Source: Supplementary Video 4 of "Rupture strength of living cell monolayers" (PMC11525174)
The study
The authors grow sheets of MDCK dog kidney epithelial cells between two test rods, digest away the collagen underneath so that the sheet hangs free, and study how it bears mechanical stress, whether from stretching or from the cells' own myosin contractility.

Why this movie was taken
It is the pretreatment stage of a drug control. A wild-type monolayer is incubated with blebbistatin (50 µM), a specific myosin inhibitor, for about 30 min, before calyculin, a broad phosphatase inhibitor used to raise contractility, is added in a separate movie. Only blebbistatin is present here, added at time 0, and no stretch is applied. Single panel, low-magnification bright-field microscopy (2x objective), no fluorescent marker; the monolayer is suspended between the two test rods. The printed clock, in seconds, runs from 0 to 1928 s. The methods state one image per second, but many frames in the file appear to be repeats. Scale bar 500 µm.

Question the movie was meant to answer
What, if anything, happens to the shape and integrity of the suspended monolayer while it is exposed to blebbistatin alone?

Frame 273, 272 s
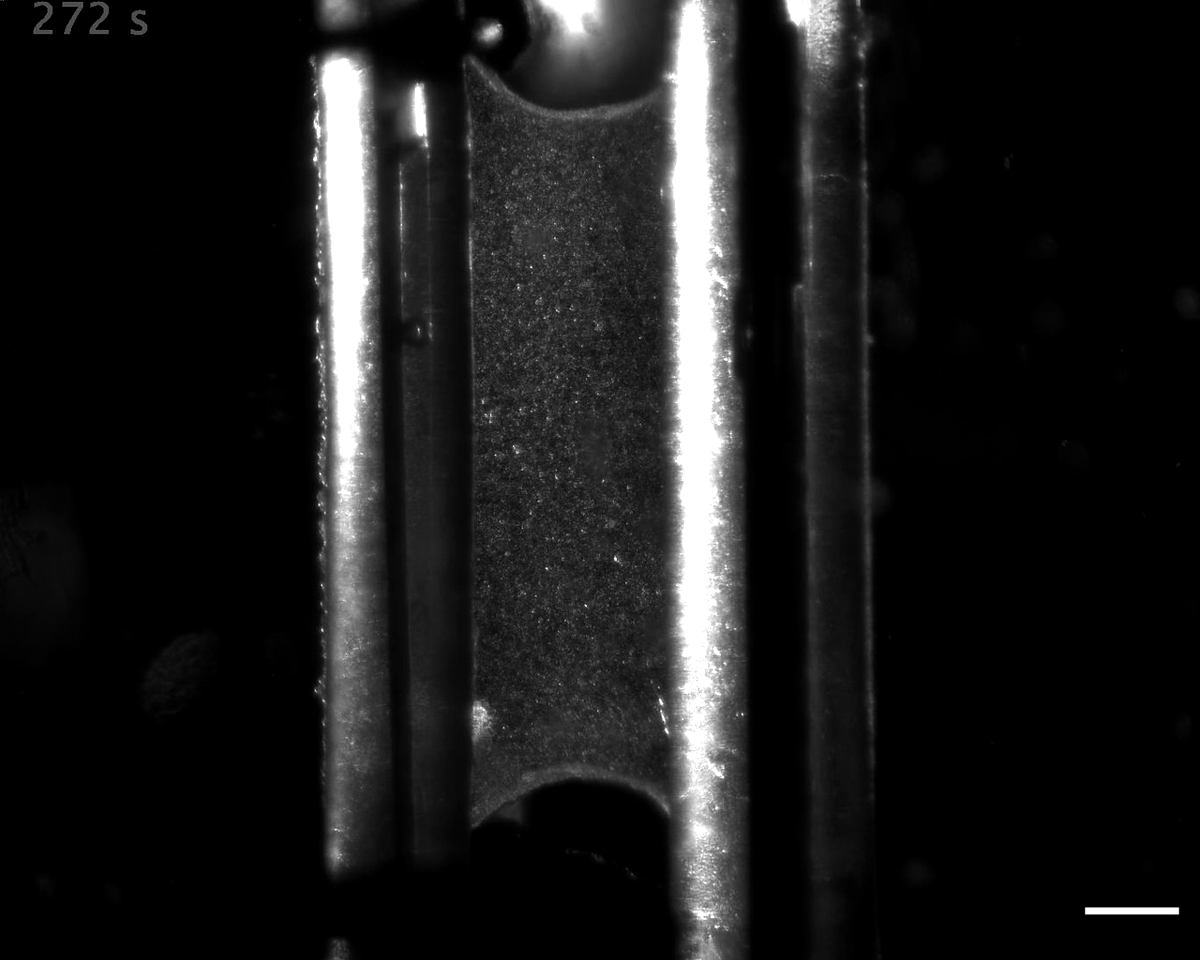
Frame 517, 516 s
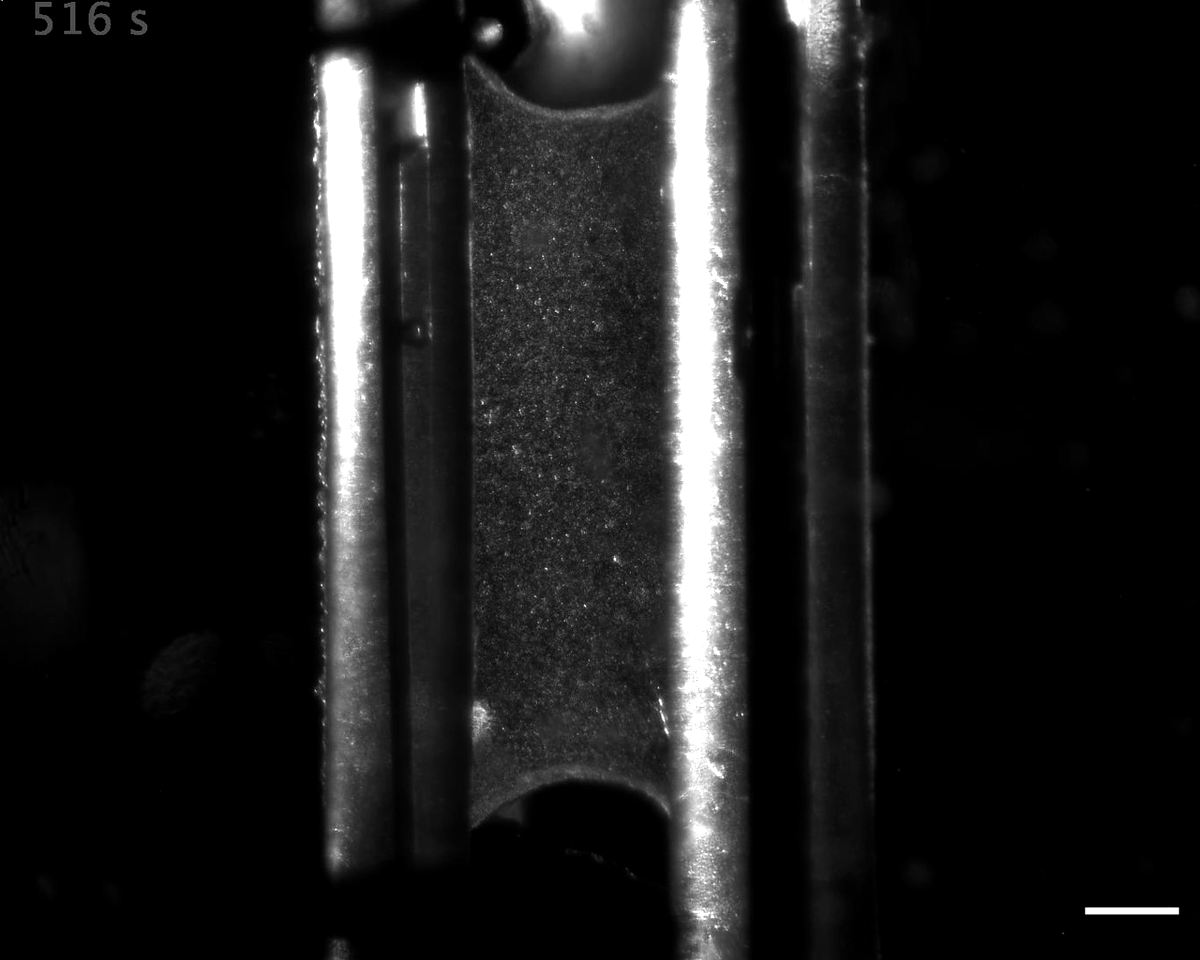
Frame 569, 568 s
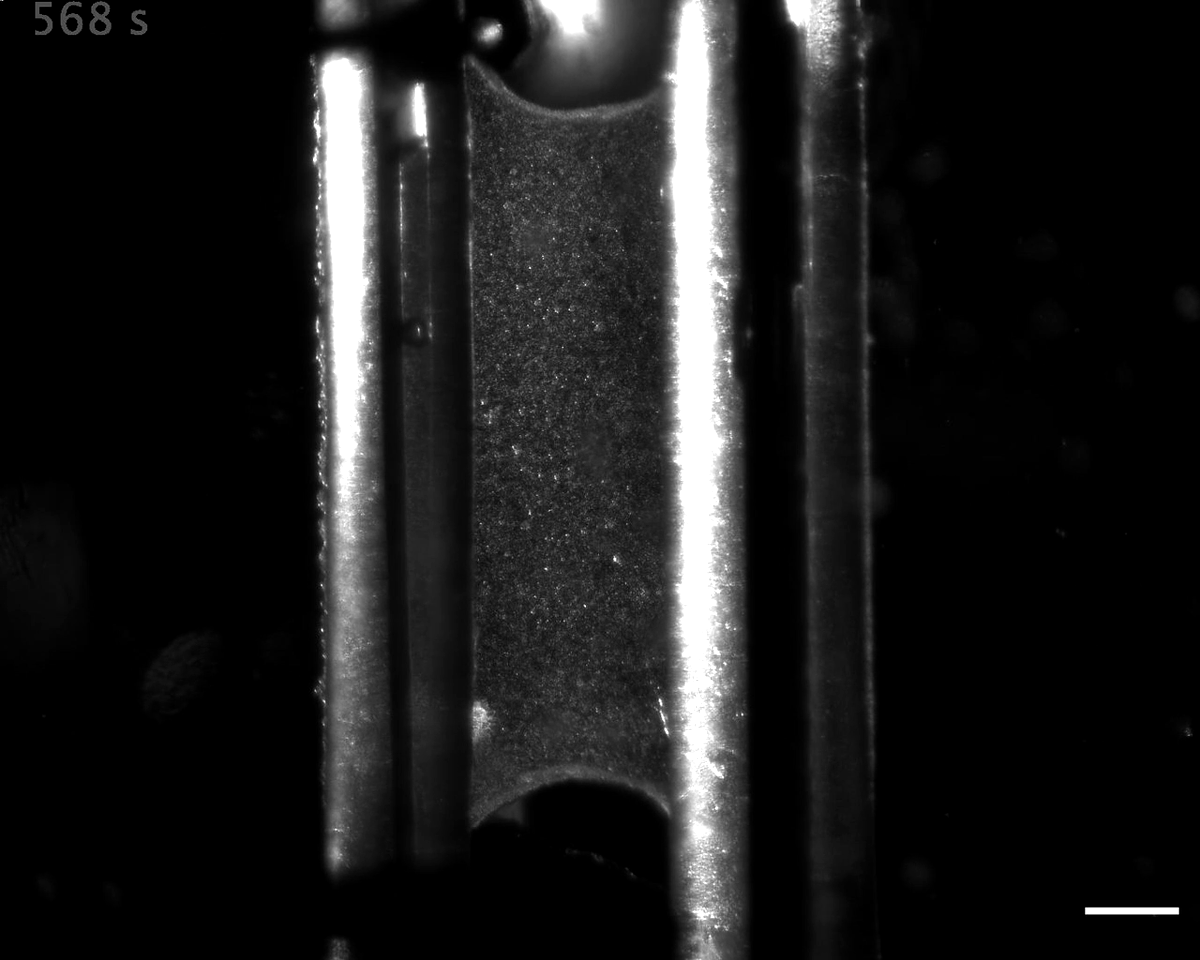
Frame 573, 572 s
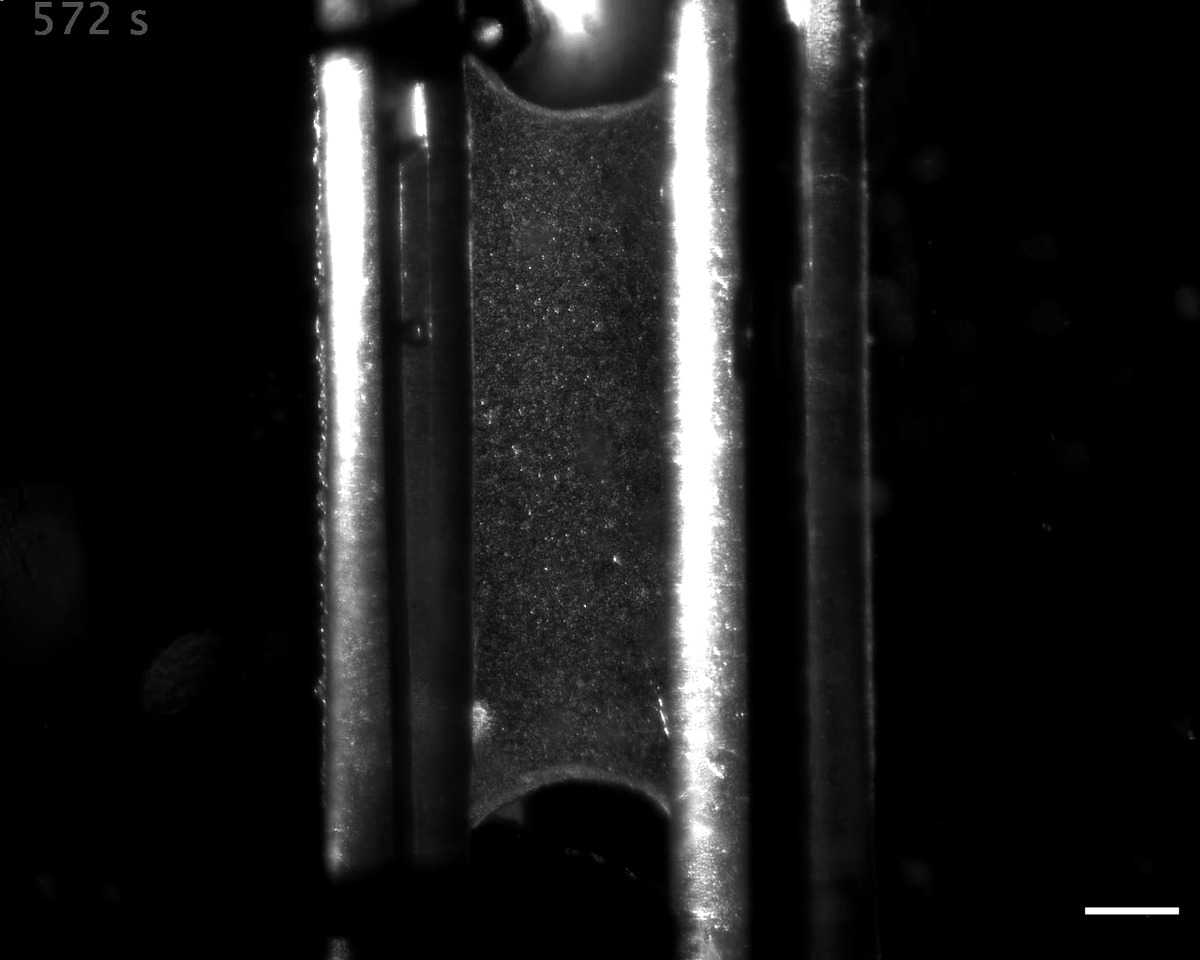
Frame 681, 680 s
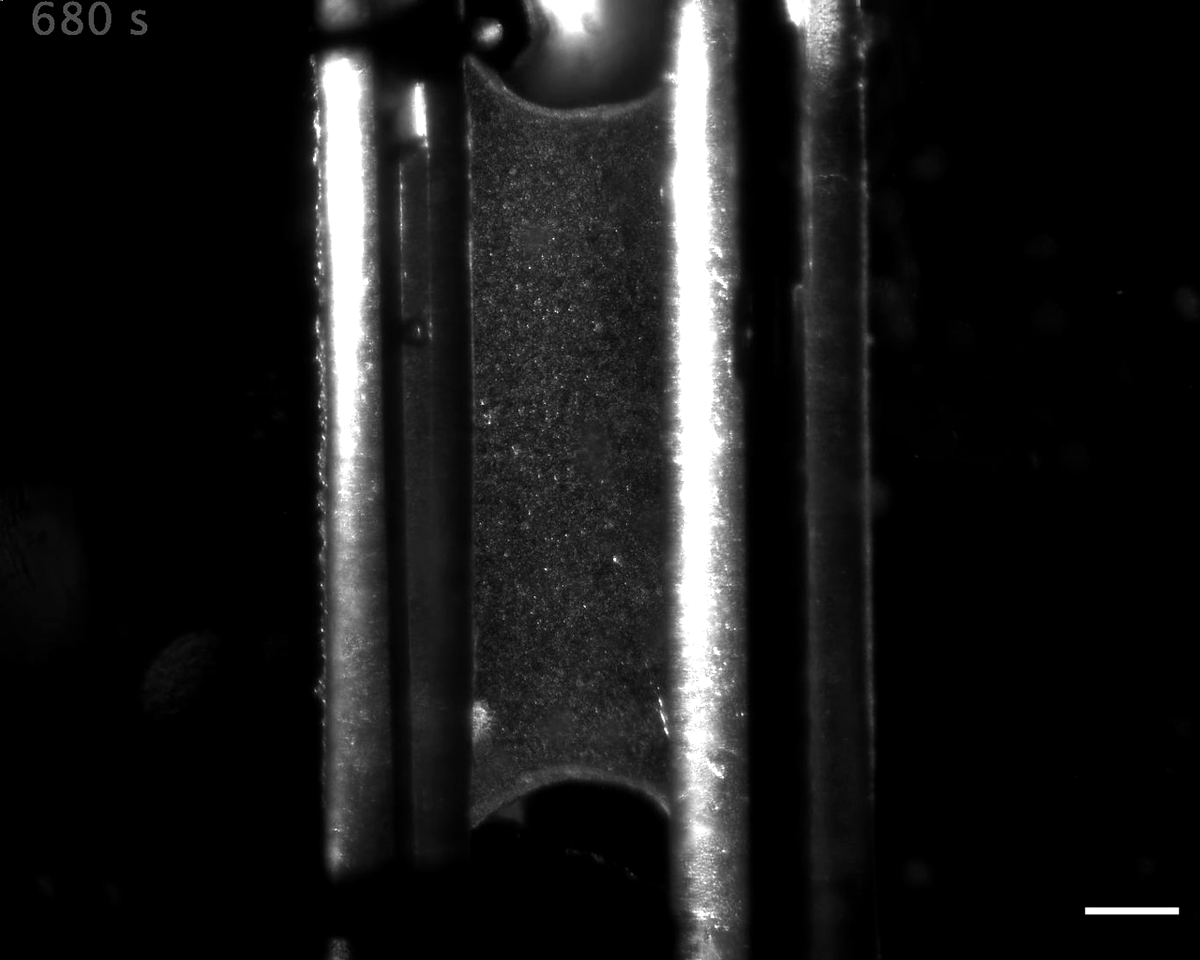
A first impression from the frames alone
The free margins creep outward after a lag, and the creep does not slow over 32 min. The notes record little margin movement for about 5 min, then opposite outward shifts of roughly 3-7 µm at 568 s, 9 µm at 972 s, 17 µm at 1356 s and 30 µm at 1928 s. The later intervals are at least as fast as the early ones. Simple passive creep under a constant load usually slows with time, so a lagged, non-slowing course fits better with a driver that is still changing. That driver could be progressive loss of myosin II tension, a rim cable weakening faster than the sheet, or slow cell spreading after contractility falls. A steadily rising cell volume would also fit. The opposite directions exclude whole-image drift. The background predicts a drug control and does not mention reshaping.

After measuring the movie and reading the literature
Free cell-sheet edges relax outward under blebbistatin
When myosin was blocked in two free-hanging sheets of kidney cells, both inward-bowed free edges slid slowly outward for 20-30 minutes without slowing, while in the one solvent-only sheet the edges moved inward.

What cannot be tested here comes first. There is no washout, inactive enantiomer, rim marker or height data, force is available only as a printed curve, and just two blebbistatin sheets and one DMSO sheet were measured. The movement and its direction are seen; the mechanism is not.

A suspended MDCK sheet has two free margins, each bowed inward between the rods. In Video 4 both margins travel about 34 µm outward by 1928 s, in opposite image directions, while rods, pipette and debris stay within about 1 µm vertically. Rates rise from near zero to about 30 nm/s, and an exponent near 1.8 fits better than a line. One threshold failed at the upper margin because of background light.

Videos 6 and 7 start 20 min before stretch and so provide a second blebbistatin sheet and a DMSO sheet. Outward, non-slowing creep is present in 2 of 2 blebbistatin sheets (4 of 4 margins) and in 0 of 1 DMSO sheet, whose margins move inward by 20 and 44 µm. Calyculin, which raises contractility, gives inward movement at both margins of Video 8, coarsely measured. In Video 3 the lower margin moves inward but the upper is inconsistent, so I do not count it as a clean control. The DMSO sheet is not still, and one of its rods shifts 8 µm sideways.

Two results go against the reader. The long lag appears in 1 of 2 sheets: Video 6 moves from the first minutes. And the creep ends: in Video 5 the Video 4 sheet, now with calyculin, slows and plateaus after about 40-45 µm more.

What drives it? The paper reports and plots falling tension. Read by eye, about half of the fall is over by some 630 s, before most of the margin movement. Non-slowing creep therefore does not require a driver that is strengthening; slow viscous relaxation after myosin loss is the simplest account. Uncurling remains a serious contributor, because the upper edge moves about twice as far as the texture at its rim. Rim-cable weakening and sag also remain. An early inward shift of texture near the upper margin, and a sideways slide of the sheet, are unexplained.

Fig. 2 and Extended Data Fig. 3 show this experiment; width over time is plotted for calyculin, not blebbistatin. The nearest opened papers show myosin-dependent monolayer tension without margin kinetics; the likeliest prior papers were not openable. I judge this a new, small-sample case of an expected relaxation.

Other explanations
1. Rim cable weakening faster than the sheet: about 35% as a contributor. For: the arcs flatten. Against: rim stays bright (upper peak 96 to 87, lower 73 to 63, with bulk dimming too). Untested: no actin or myosin marker.
2. Uncurling of a rolled margin: about 35% as a contributor. For: suspended sheets unfurl under stretch (paper); upper edge moves about twice as far as rim texture, and near-rim tissue strains more than bulk; upper rim excess brightness spreads (473 to 646). Against: the rim peak translates with the edge and the band remains visible; pinning at rods also gives edge-local strain. Not separable at 2x bright field.
3. Cell spreading or volume rise without tension loss: about 10%. The DMSO sheet moves inward, but cell height is not visible.
4. Evaporation, warming or solvent effects common to all movies: under 5% for the outward direction, which the one DMSO sheet does not share; they may set the moving baseline.
5. Drift or zoom: under 2% in Videos 4 and 6.
6. Out-of-plane sag: about 15% as a contributor. Plotted tension goes slightly negative, texture slides sideways. No height data.

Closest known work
Nearest opened: PMC11525174 (source): same sheets, tension falls under blebbistatin; margin displacement not measured. Left as new: outward margin movement, its time course and its opposite sign in DMSO.
PMC4043320 (opened, passages): blebbistatin nearly halves apparent stiffness of MDCK monolayers; attached to collagen, no free margin.
PMC6398478 (opened, passages): blebbistatin stops contractile detachment of MDCK sheets in tubes; different geometry, no margin kinetics.
PMC7029884 (abstract only): creep and relaxation rheology of epithelial monolayers; no drug-driven margin movement in the abstract.
Earlier suspended-sheet papers on curling, planarity and stress relaxation are recalled as likely nearer, but did not come up in the searches (a guessed id failed). They are untested leads, so absence from print is not established.

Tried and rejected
Drift or zoom in Video 4. Repeated frames (none among decoded frames). Lag as a general feature: against, Video 6 moves from the first minutes, exponent 1.2. Unending creep: against, in Video 5 the lower margin goes on at about 34 nm/s for 500 s, then both slow and plateau near +40-45 µm by 2500-3000 s, then recede slightly at the upper margin; calyculin is present. Videos 4 and 5 are offset by 1.3-1.7 px at the rods and separated by an unknown gap, so totals were not summed. Calyculin as a clean opposite control: only Video 8 has both margins inward; the Video 3 upper margin is inconsistent. First drift script failed on a library keyword. Not run: vehicle replicates, washout, enantiomer, rim marker, simultaneous force (not available here).

